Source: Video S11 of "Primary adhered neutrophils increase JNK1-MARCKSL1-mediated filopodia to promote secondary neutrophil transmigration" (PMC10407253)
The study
The authors perfuse human neutrophils over cultured human umbilical vein endothelial cells (HUVECs) inflamed with TNFα, and test how kinase signalling in the endothelial cells affects adhesion, crawling and crossing of the cell layer (diapedesis).

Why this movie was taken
It is one of a set comparing kinase inhibitors with a mock treatment. A confluent HUVEC monolayer, treated overnight with TNFα, received (if S11) an ERK pathway inhibitor (PD184352, 2 µM) for 30 min. Primary neutrophils from healthy donors were then perfused through the flow chamber (0.8 dyne/cm²). Single greyscale panel, widefield transmitted light, 10x objective; no fluorescent marker is shown. Neutrophils are added at the start. The printed clock runs from 00:00 to 14:59 (min:s); 89 frames, so about 10 s apart. Scale bar 100 µm.

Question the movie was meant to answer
How do neutrophils adhere to, crawl on and cross the endothelial layer under this treatment, compared with mock-treated cells?

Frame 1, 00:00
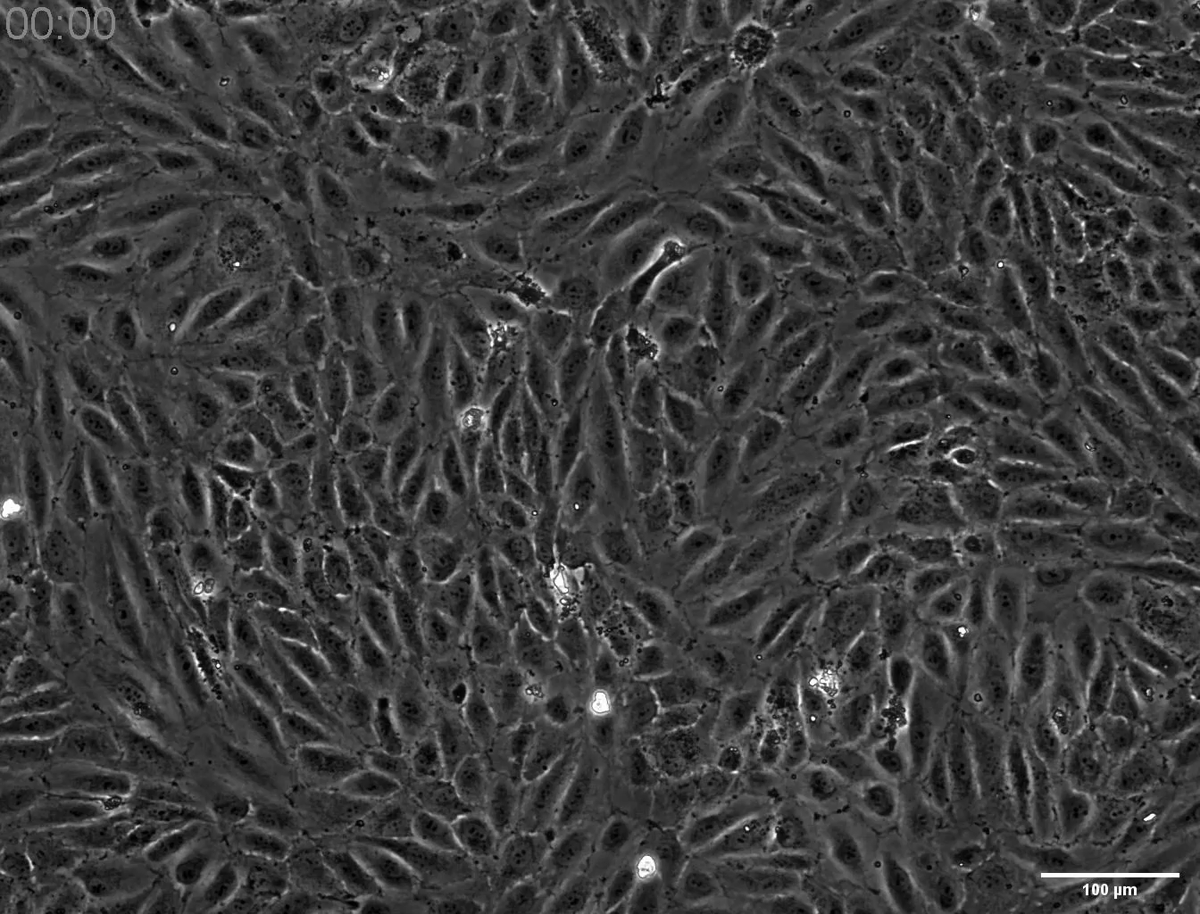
The endothelial sheet is confluent and inflamed, and it is waiting for neutrophils. HUVECs lie edge to edge, mostly as elongated cells with oval nuclei and nucleoli, packed into locally aligned swirls with no common orientation, so overnight TNFα has left the layer without obvious large gaps. A few highly refractile, rounded or granular bodies are probably dying endothelial cells or their remains. I see no clear population of attached neutrophils, which makes this a useful baseline.

In such endothelium, TNFα is known to induce E-selectin, ICAM-1, VCAM-1 and chemokines; none is labelled here. Neutrophils captured from flow by selectins are activated by chemokines, arrest through β2 integrins binding ICAM-1, then crawl to a crossing site, usually a cell junction. Engaged ICAM-1 also signals into the endothelial cell, helping to loosen VE-cadherin contacts and remodel actin around the passing leukocyte.

If this is the ERK-pathway movie, PD184352 has blocked MEK, upstream of ERK, for only 30 minutes, after the overnight TNFα response, so it mainly tests signalling during the encounter. Phase contrast should separate the steps: neutrophils above the layer look bright, and those that have crossed flatten and darken. This single frame cannot show a drug effect; that needs the mock movie.

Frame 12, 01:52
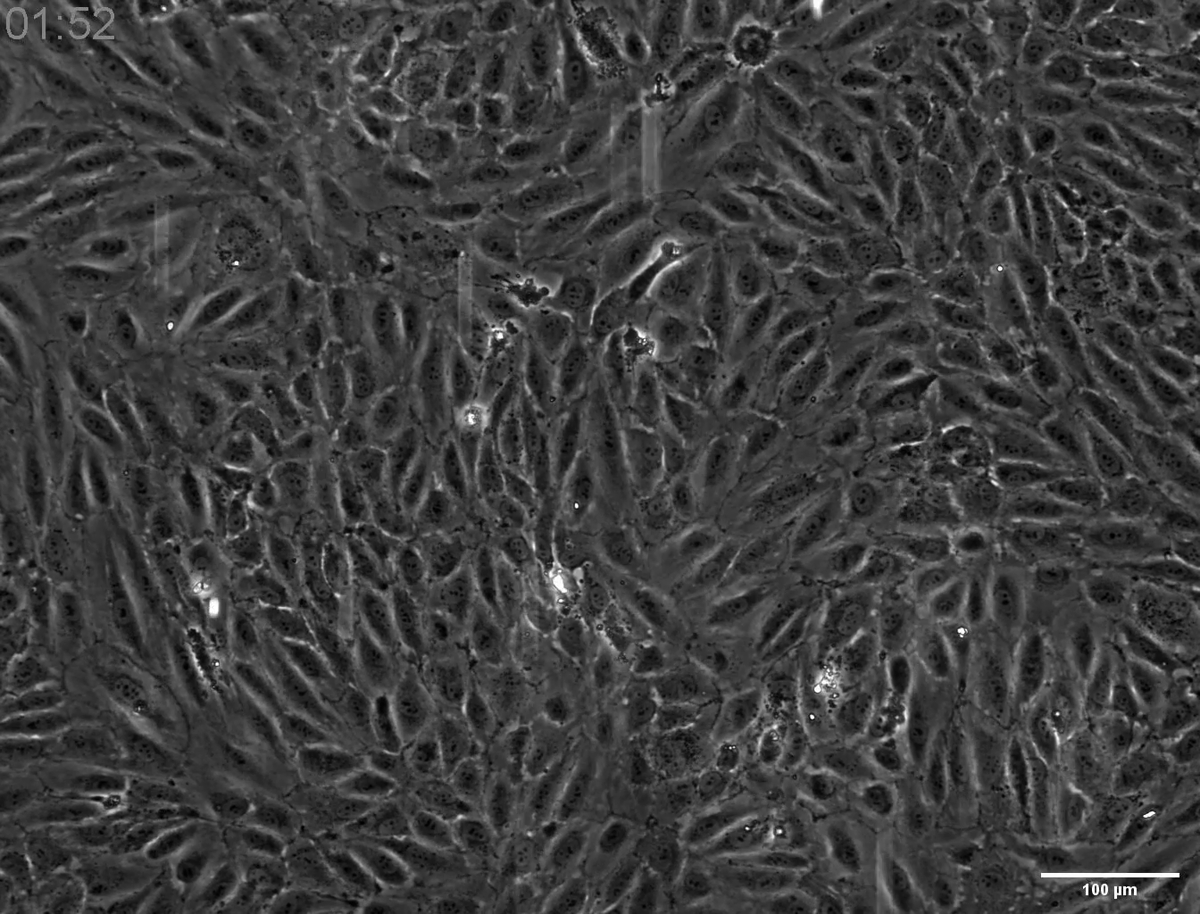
The first neutrophils are now reaching the endothelium, most still carried by the flow. Pale parallel streaks, several tens of micrometres long, are visible over the sheet from 01:42 and more clearly at 01:52; they are best read as cells blurred by fast transit above it. Two compact bright bodies at 01:52, one beside a granular cell, are much less smeared, so they may be slow cells near the surface, perhaps being captured by selectins. One frame cannot separate rolling from a pause, and I see no cell that has clearly arrested, spread or crossed.

Before this, starting the flow cleared loose material: three bright bodies shifted along the streak axis within 20 s and had left their places by 00:30, when a few smeared bodies crossed the field. They were therefore loosely attached cells or debris, while most other granular bodies held on. A single round body appears at 01:01 and is gone 10 s later, perhaps an early neutrophil that failed to hold.

The HUVEC layer stayed confluent with its swirls intact. One bright-rimmed cell flattened before the streaks appeared, so neutrophils probably did not cause it. No inhibitor effect can be read yet.

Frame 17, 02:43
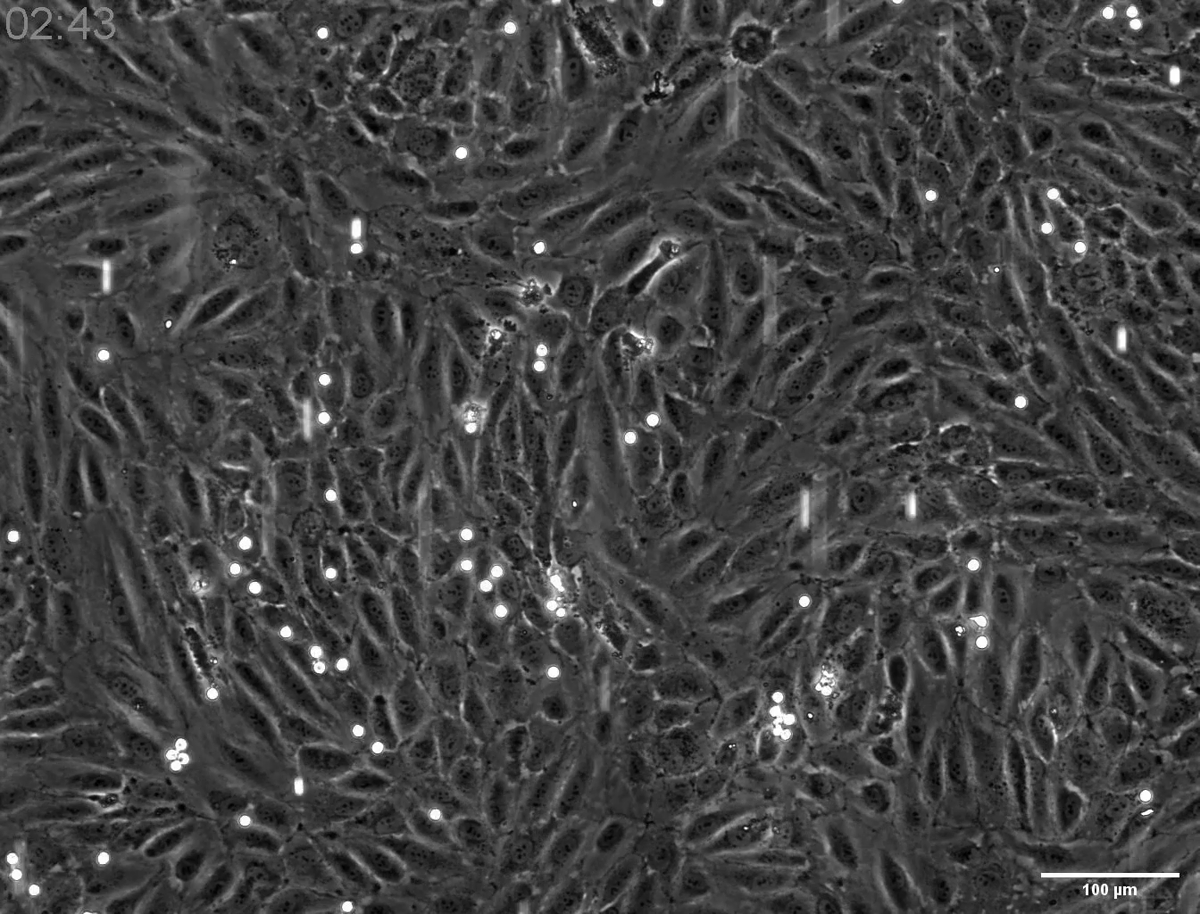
The inflamed endothelium has begun capturing neutrophils from the flow in large numbers. Round, phase-bright cells on the sheet rise from very few at 02:02 to several dozen by 02:43, mostly in the last 20 s, so the dense part of the suspension has probably just arrived. Some arrest firmly: one neutrophil caught by 02:02 holds its place for 40 s, and another for 30 s from 02:12, consistent with chemokine-activated β2 integrins holding on ICAM-1. Others leave or shift position within 10 s, as expected for rolling or brief selectin tethering, while streaked cells still pass above.

Neutrophils also gather in small groups, two of them with four or five cells. Attached neutrophils may be helping capture others through L-selectin and PSGL-1, though preformed clumps are possible.

The two compact bodies at 01:52 were gone by 02:02, so they were not stably captured. All attached cells remain round and bright, with no clear spreading or crossing, and the HUVEC layer looks intact. If ERK signalling is blocked, it has not prevented capture or arrest; the rate needs the mock for comparison.

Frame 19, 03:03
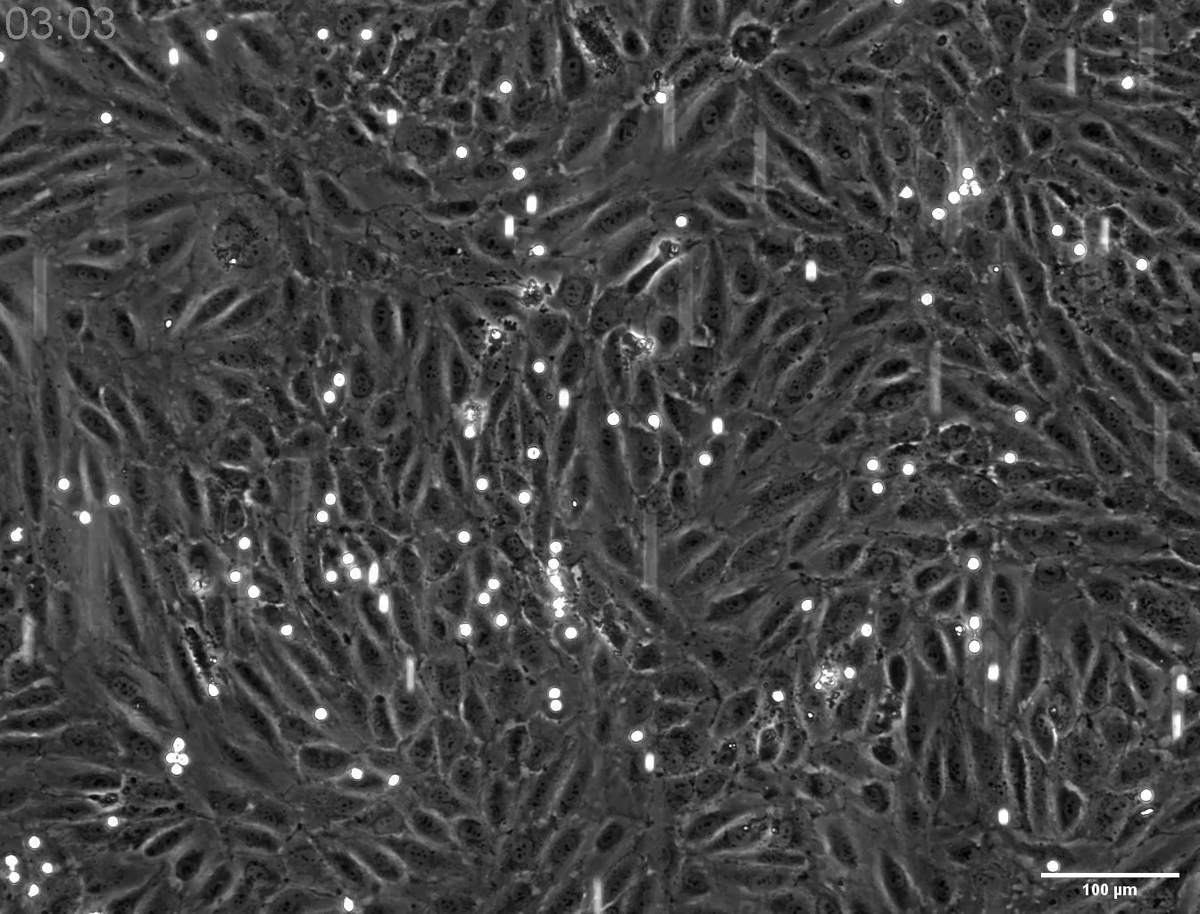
The inflamed endothelium keeps capturing neutrophils faster than it loses them: by 03:03 roughly a third to a half more bright cells are on the sheet, and they now dot most of it. Many short, thick bars among them are probably slow cells travelling near the surface, while the long, faint streaks are faster cells higher in the flow.

Holding strength varies. Several single neutrophils stay put for the whole 20 s, and one creeps about 10 µm along the flow axis, slowing as if rolling were giving way to arrest. One group of about five was gone by 02:53 except for a single cell, whereas another of similar size did not move. A new group appeared in one 10 s step and then loosened, which favours arrival as a clump. Neutrophils also line up against a granular body, which may snag them or expose ligand.

One cell is now angular, perhaps starting to polarise. None has become phase-dark, so I see no crossing, and no inhibitor effect can be judged yet.

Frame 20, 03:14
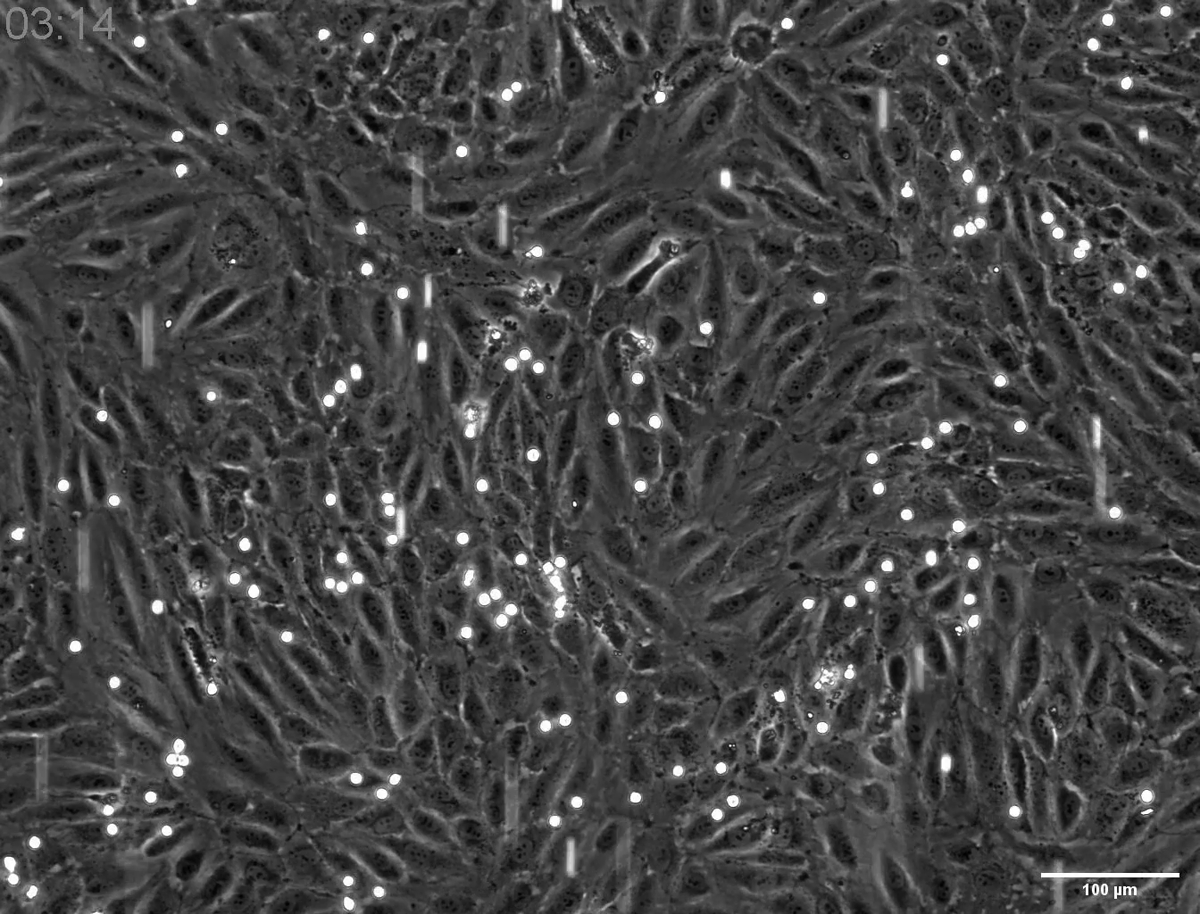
The inflamed endothelium is still gaining neutrophils: about a third more bright cells sit on the sheet than at 03:03, and streaked cells show that delivery continues. Arrest and rolling coexist. Many single neutrophils hold their place, while several others creep about 5 µm in the same direction along the flow axis. Others vanish or appear within the 10 s step, so turnover beneath the net gain is high.

New arrivals often settle beside attached cells. One group of three becomes four with two of its members unmoved, which fits capture by already-bound neutrophils better than a clump landing; a sticky endothelial patch would look the same. Another group has rearranged, so its members were only loosely held.

A neutrophil that was angular at 03:03 stays in place and now tapers to one side, and a few others look irregular. This supports early polarisation, probably as chemokine and integrin signals reorganise actin. Directed crawling is not yet clear, and no cell has darkened as crossing would predict.

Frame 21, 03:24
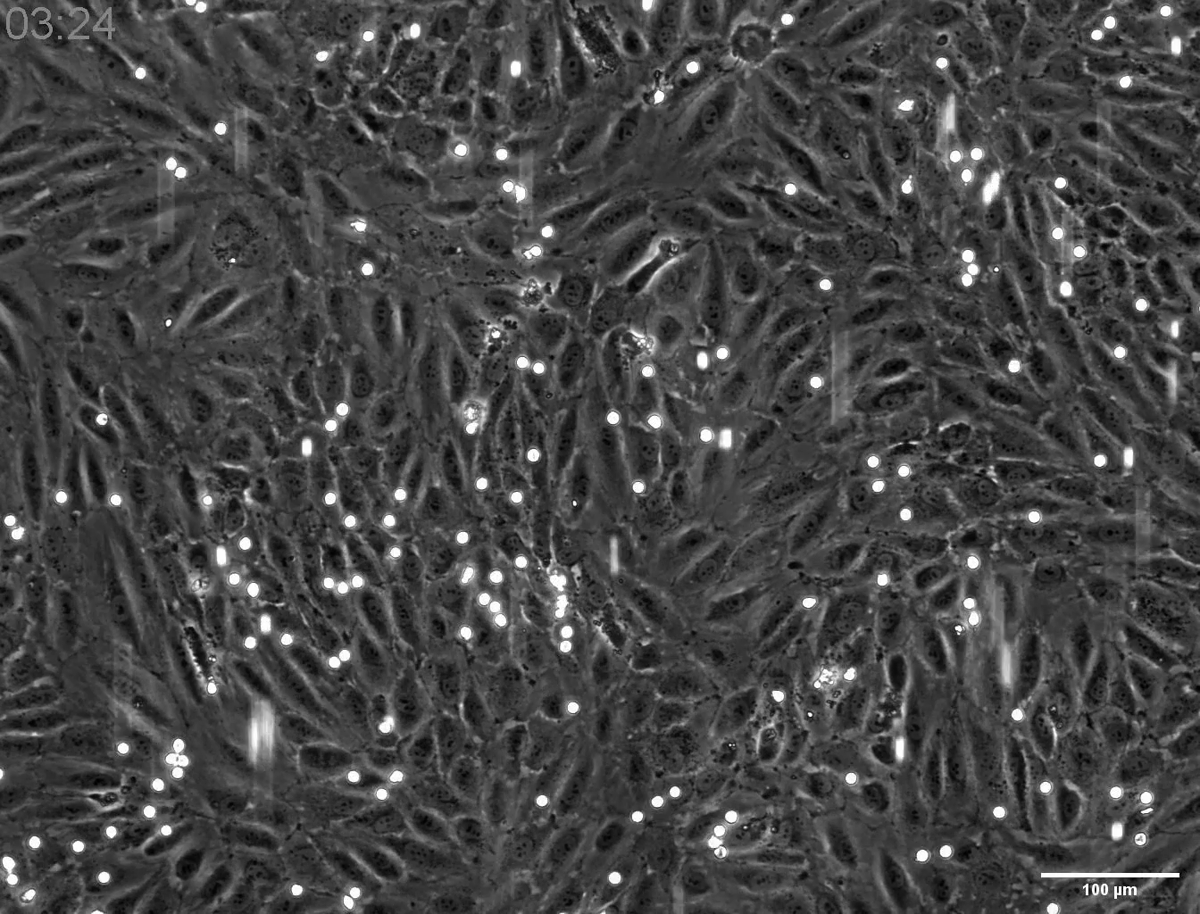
Neutrophil arrival still exceeds loss on the inflamed endothelium, but the net gain is slowing: about a tenth more bright cells sit on the sheet than at 03:14, after steps of about a third, although streaked cells show that flow still delivers more. The population is dividing by bond strength: many single neutrophils hold the same spots, including a four-cell group, as integrin arrest predicts. Others are replaced by cells about 15–25 µm further along the flow axis, which would fit selectin rolling at roughly 2 µm/s, though 10 s steps leave some identities uncertain.

A row of three neutrophils is gone, and a differently arranged trio now sits slightly downstream. The same cells may have rolled on, or a new set may have replaced them. Elsewhere one cell of a pair stays while its partner leaves, so neighbours do not share equal adhesion.

One held neutrophil keeps a small protrusion on one side, while another has lost some of its uniform brightness without moving, probably the start of shape change or spreading. Neither is clearly crawling or crossing, and the HUVEC layer shows no new gaps.

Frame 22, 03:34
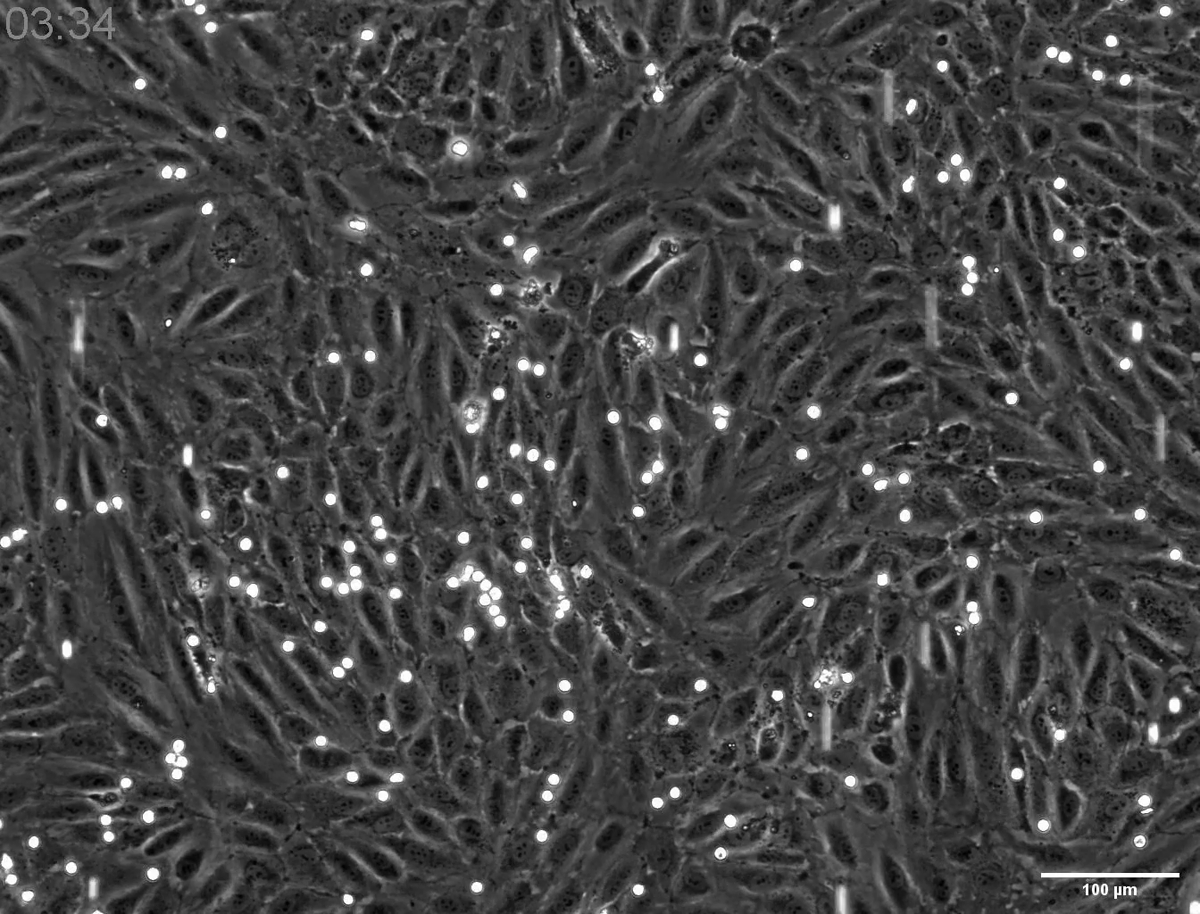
Arrested neutrophils are now acting as sites where others accumulate on the inflamed endothelium. Three cells of one cluster keep their places while several more pack around them, making a chain of about eight; most of the additions sit on the upstream side. The trio that looked rearranged at 03:24 now holds, and a fourth cell joins it, again upstream. Rolling cells may be stopping against arrested ones, with L-selectin–PSGL-1 contact possibly helping. Pure secondary capture often leaves strings downstream in other flow assays, so collision or a locally adhesive endothelial patch is also plausible.

Firm hold is still not universal. Two neutrophils below a granular body have left their spots, one pair creeps about 6 µm downstream together, and another cell shifts about 17 µm, consistent with slow rolling.

A few held neutrophils are elongated or less uniformly bright, probably early polarisation and spreading. None is clearly phase-dark beneath the intact layer, so crossing is not yet evident.

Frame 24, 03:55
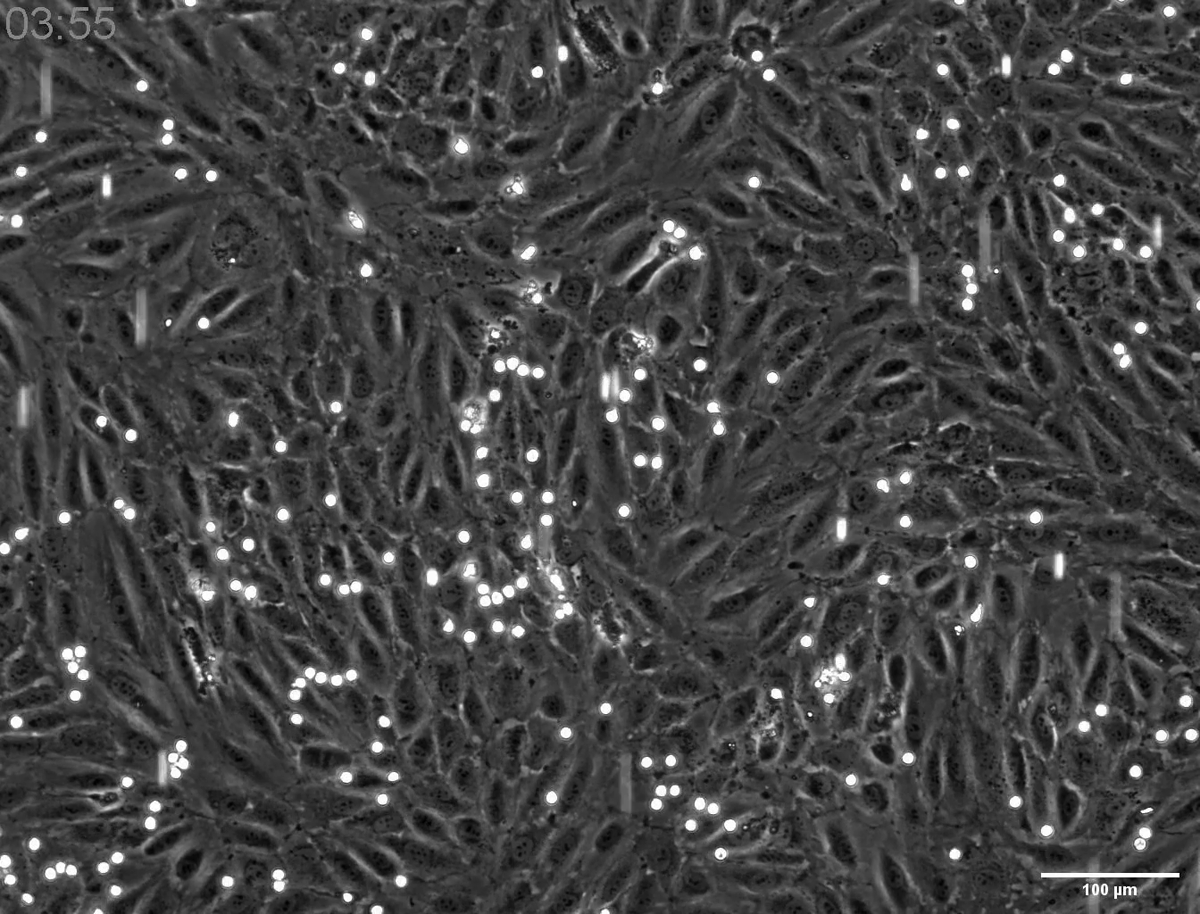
The endothelium still gains neutrophils, but contacts between them turn over faster than the holds beneath. The chain of about eight, which I read as accumulation, had partly broken up within 10 s. Some of its members crept only a few micrometres and held, and others settled beside them. The trio also keeps its places, while its upstream fourth cell has gone. So many neighbours were probably only bumping or rolling past, and last time's note overstated how well arrested cells retain newcomers.

Some nuclei do grow: one pair held for 20 s and now anchors a loose group of about six or seven, while another slowed to a stop and gained a curved string of cells. Elsewhere a group of five formed and largely dispersed within 20 s, and a new cluster appeared in one step, perhaps landing as a clump.

A few long-held cells look tapered or unevenly bright, probably polarising and spreading. None is clearly dark beneath the intact layer, so crossing remains unseen.

